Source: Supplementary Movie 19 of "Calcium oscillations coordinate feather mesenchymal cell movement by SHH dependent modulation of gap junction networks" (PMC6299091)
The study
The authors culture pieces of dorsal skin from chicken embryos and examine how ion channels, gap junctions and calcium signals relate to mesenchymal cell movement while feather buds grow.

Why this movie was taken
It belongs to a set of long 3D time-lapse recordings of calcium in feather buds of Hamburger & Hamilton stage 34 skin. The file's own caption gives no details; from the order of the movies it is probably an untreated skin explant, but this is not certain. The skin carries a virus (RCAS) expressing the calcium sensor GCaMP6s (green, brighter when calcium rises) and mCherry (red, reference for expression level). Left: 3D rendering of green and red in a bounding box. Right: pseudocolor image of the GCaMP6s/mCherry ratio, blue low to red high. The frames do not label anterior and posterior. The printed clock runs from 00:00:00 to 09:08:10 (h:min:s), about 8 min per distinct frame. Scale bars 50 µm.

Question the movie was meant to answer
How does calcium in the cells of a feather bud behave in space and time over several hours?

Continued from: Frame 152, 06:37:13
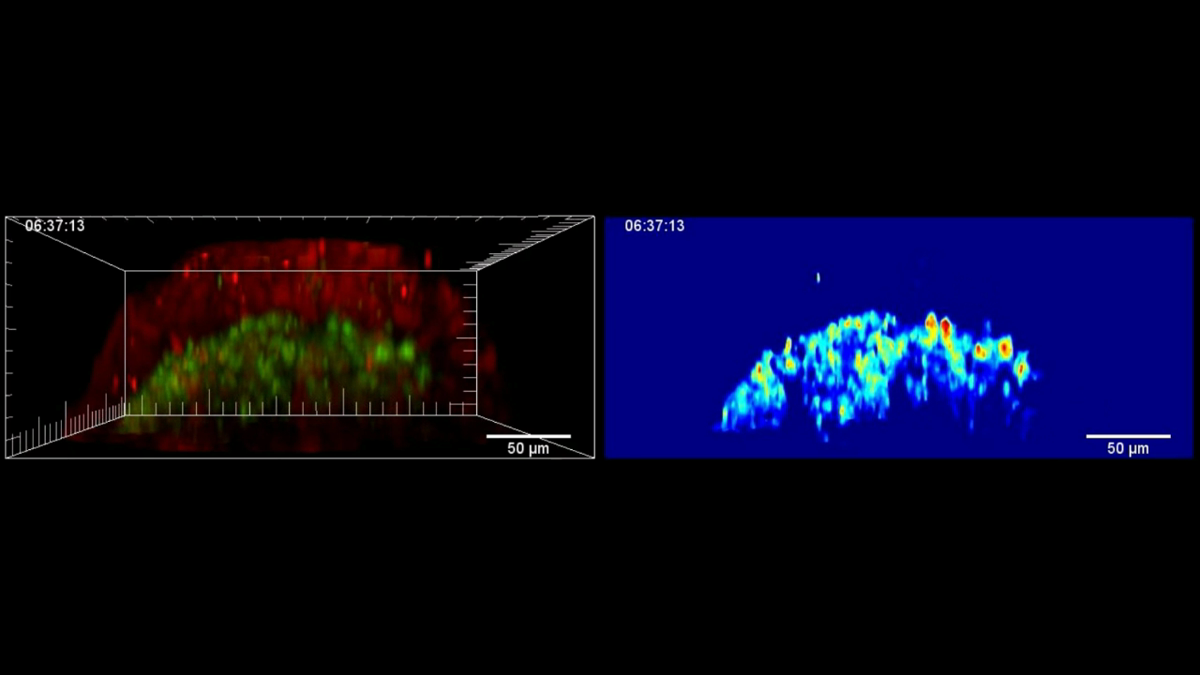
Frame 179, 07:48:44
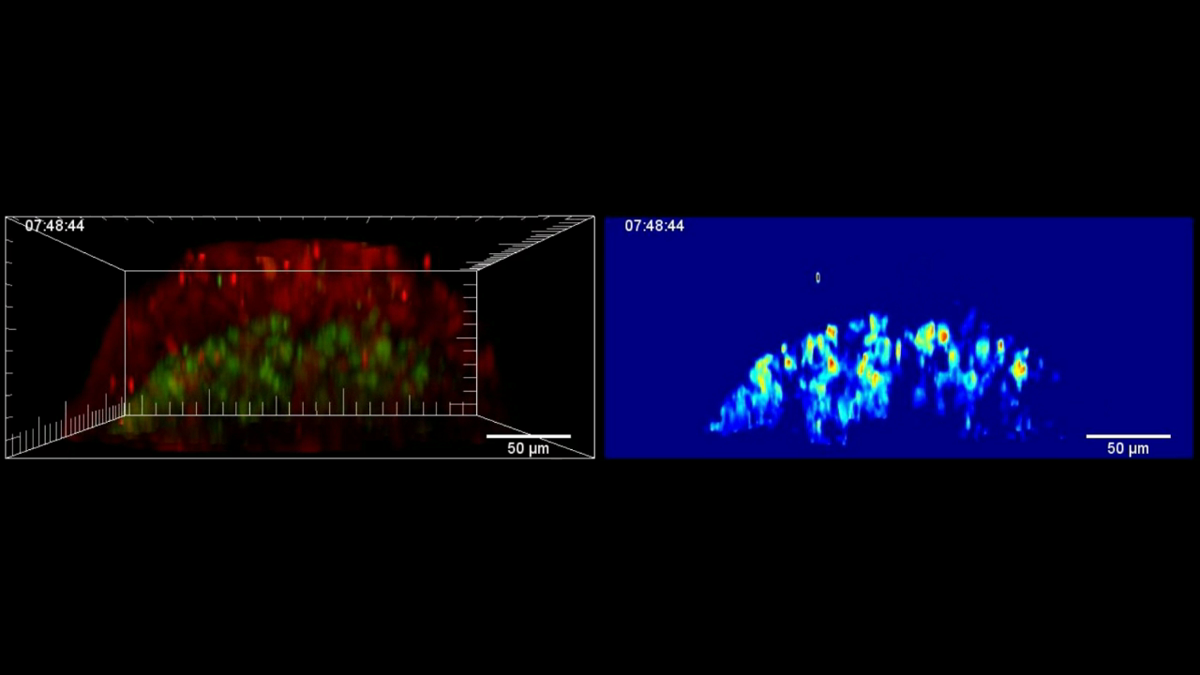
The core mesenchyme's second calcium rise is subsiding, more slowly than the first. Gaps widen gradually from about 421 minutes, then by 469 the domain breaks into separate cells and clusters, including at the bridge toward the opposite flank. In the upper part of the domain GCaMP6s falls by about a third while mCherry there falls by less than a tenth, so calcium has probably fallen, though a faint glow shows that some cells have only slipped below the ratio's display floor. The flank recruited earlier stays active toward the base, so the decline is uneven.

Individual cells do not follow the decline together. Two neighbours on the upper margin peak at 405 minutes, ease together by 421, then recover a little in their brightest parts from 445. A cell on the opposite flank, already bright at 405 and 413, is abruptly lost by 429, while the one just outside it stays raised. Its mCherry falls sharply too, so this may be a cell dying, leaving or losing sensor rather than only lowering its calcium. The paired cells could share an input or be coupled, but such differences suggest that local entry or release outlasts a fading shared drive.

A tiny spot in the cap persists throughout, with a flickering ratio and no recruited neighbours; it could be a thin cell or a cell fragment.

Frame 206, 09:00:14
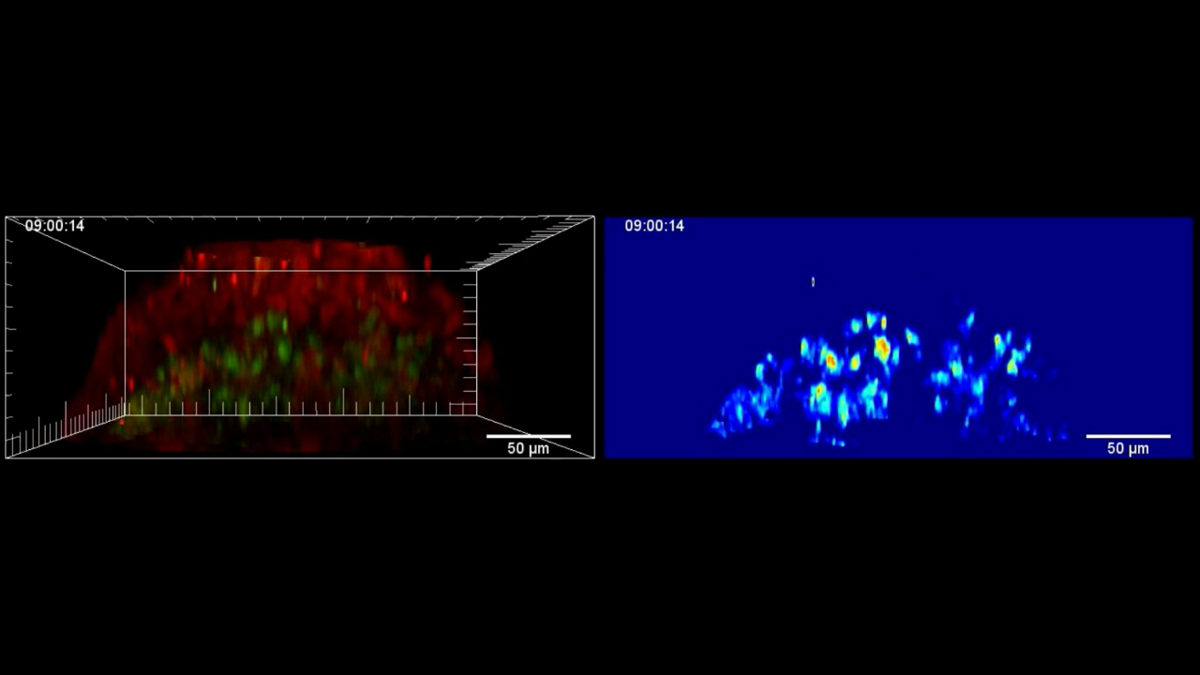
The core mesenchyme's second calcium rise keeps subsiding, now including the flank recruited earlier: its brightest cells fade from about 500 minutes and only a low ratio remains by 540. The bridge between the two halves of the domain also goes quiet, leaving a wide gap. GCaMP6s dims and breaks into scattered cells, and falls proportionally more than mCherry, so calcium has probably fallen rather than sensor simply being lost.

Single cells still depart from this trend. On the bridge, one cell falls sharply by 477 minutes with its mCherry unchanged, just as an adjacent cell peaks, and that one drops by 493. A cell on the opposite flank is brightest in GCaMP6s at about 485 to 493; its ratio peaks once more at 500 as mCherry dims, but calcium is probably already falling, and it has clearly declined by 516. Near the centre, a cell or tight cluster gains GCaMP6s from 493 to about 508 and keeps a high ratio to 540, although its GCaMP6s slowly eases, while cells beneath it fade.

Strong cells also outlasted the first decline, which again suggests local entry or release persisting as a shared drive fades. The second rise is ending after more than six hours, so the two rises do not share a fixed duration.

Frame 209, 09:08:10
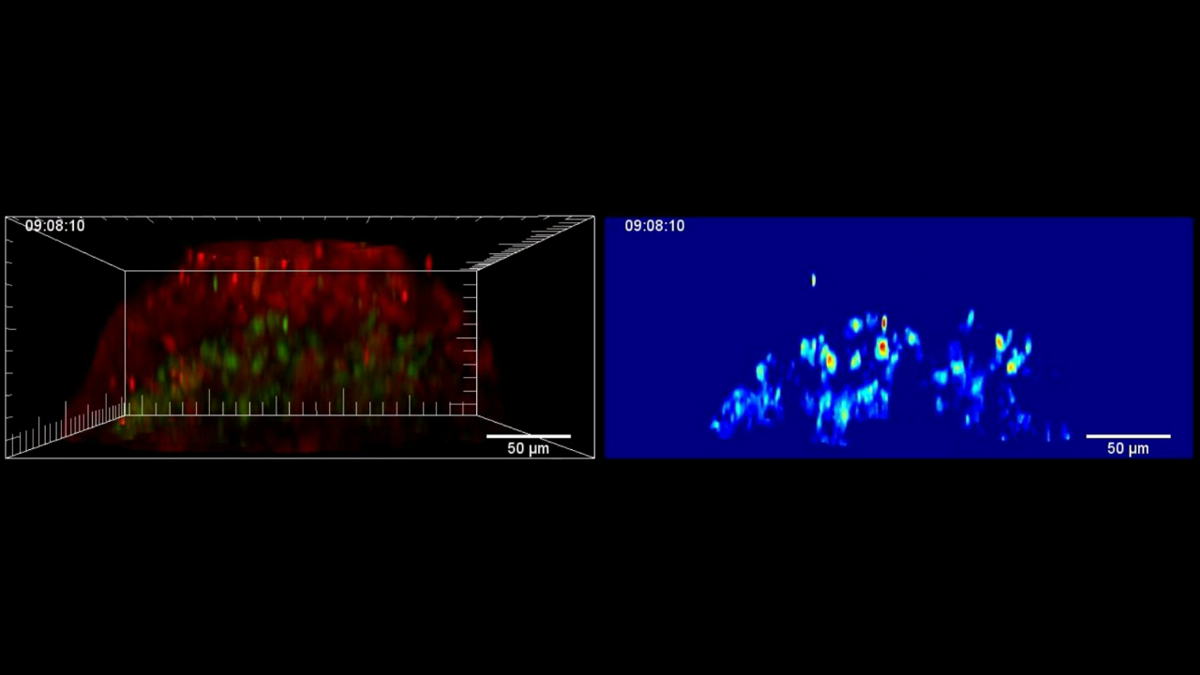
The core mesenchyme ends the recording with its shared calcium rise low and broken up into scattered cells. Over this single 8-minute step, the central cell or cluster that has been high for about 50 minutes narrows, and its GCaMP6s drops by nearly a third. Its ratio peak reads higher only in a small spot where mCherry is also dim, so its calcium has probably fallen or held, not climbed. A small cell just above it reaches a very high ratio with almost unchanged GCaMP6s, so that gain is uncertain too. The cell beside that one fades, and a deeper cell that had been peaking drops to a low ratio with its GCaMP6s, a real fall. Two cells on the opposite flank strengthen slightly at most.

The last step is therefore mainly further decline, with a few cells still holding signal. Cells that seem close here still differ, which suggests local entry or release, but they may lie at different depths. The tiny cap spot flickers without recruiting neighbours.

Over nine hours, calcium stayed mostly in a domain beneath the quiet cap, rising broadly twice with local peaks on top. The movie alone cannot identify the drive, or show whether it guides cell movement.

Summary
A feather bud grows as its dermal mesenchymal cells rearrange beneath an epithelium. Calcium, entering through channels or released from stores, could regulate their contractility and adhesion, and gap junctions could couple neighbours. Here, the bud starts nearly silent (00:00), with two isolated active spots. From about 00:24, cells beneath the cap, probably mesenchyme, raise calcium together, reaching a broad plateau by 01:04–01:19. Meanwhile the bud rises by roughly 12–18 µm in the first 2.4 hours, until its tip leaves the imaged volume. A basal group fires briefly, peaking near 01:43. The shared rise subsides to a trough at about 02:15–02:23, then returns in largely the same domain from 02:39. This second rise fills in by 03:34, extends down one flank through about 05:26, becomes uneven by 06:37 and breaks up from 07:49. At 09:08 a few strong cells remain above a low background. The mCherry-rich cap stays mostly quiet throughout. The pattern suggests a slow shared drive acting on cells with different thresholds, with local channel entry or store release adding individual peaks.

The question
The movie answers the question partly. In space, calcium activity occupies a broad domain under a largely silent cap (01:51, 04:14, 06:37). In time, it shows two slow population rises of unequal length, about two hours and more than six, with individual peaks lasting from one or two time points to hours. Cells share a raised baseline, but some that appear adjacent change in opposite directions (07:57), so coordination looks loose; the view superimposes depths, so not all such cells need touch. Other work shows dye passing between cells through gap junctions in early feather skin, with connexin 43 the most abundant isoform (PMC11161087), so coupling is plausible. Sampling every 8 minutes would miss fast oscillations or waves, two rises do not establish a rhythm, and unmarked polarity prevents an anterior–posterior comparison. The movie does not test channels, gap junctions or effects on movement.

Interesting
First, the active domain lies under a quiet, mCherry-rich shell. Companion sections of what appears to be the same bud show it as an arched band, about 30 µm thick; tissue beneath it becomes too dim in mCherry to judge. The shell could be epithelium or distal mesenchyme. The outer boundary is clear, but its cause is uncertain, and signal loss with depth would not readily explain a brighter deep signal. Tissue markers and a calcium ionophore would test identity and sensor responsiveness.

Second, the active edge advances by roughly 40–50 µm down one flank between about 03:00 and 05:26, while mCherry landmarks there barely move sideways. Progressive recruitment is therefore more likely than active cells migrating outward. Repeating this with gap-junction blockers would test whether recruitment is relayed or follows a shared drive.

Third, strong isolated cells recruit no visible neighbours, including cap cells (04:14, 05:57), a cell near the bud's edge that outlasted much of the first rise (01:27–02:07), and basal cells that fired before the core above them was strongly active (02:47). They may be weakly coupled, specialised or stressed. The isolation is clear at this sampling rate; the reason is a guess. Faster imaging, dye transfer and death markers would distinguish these explanations.

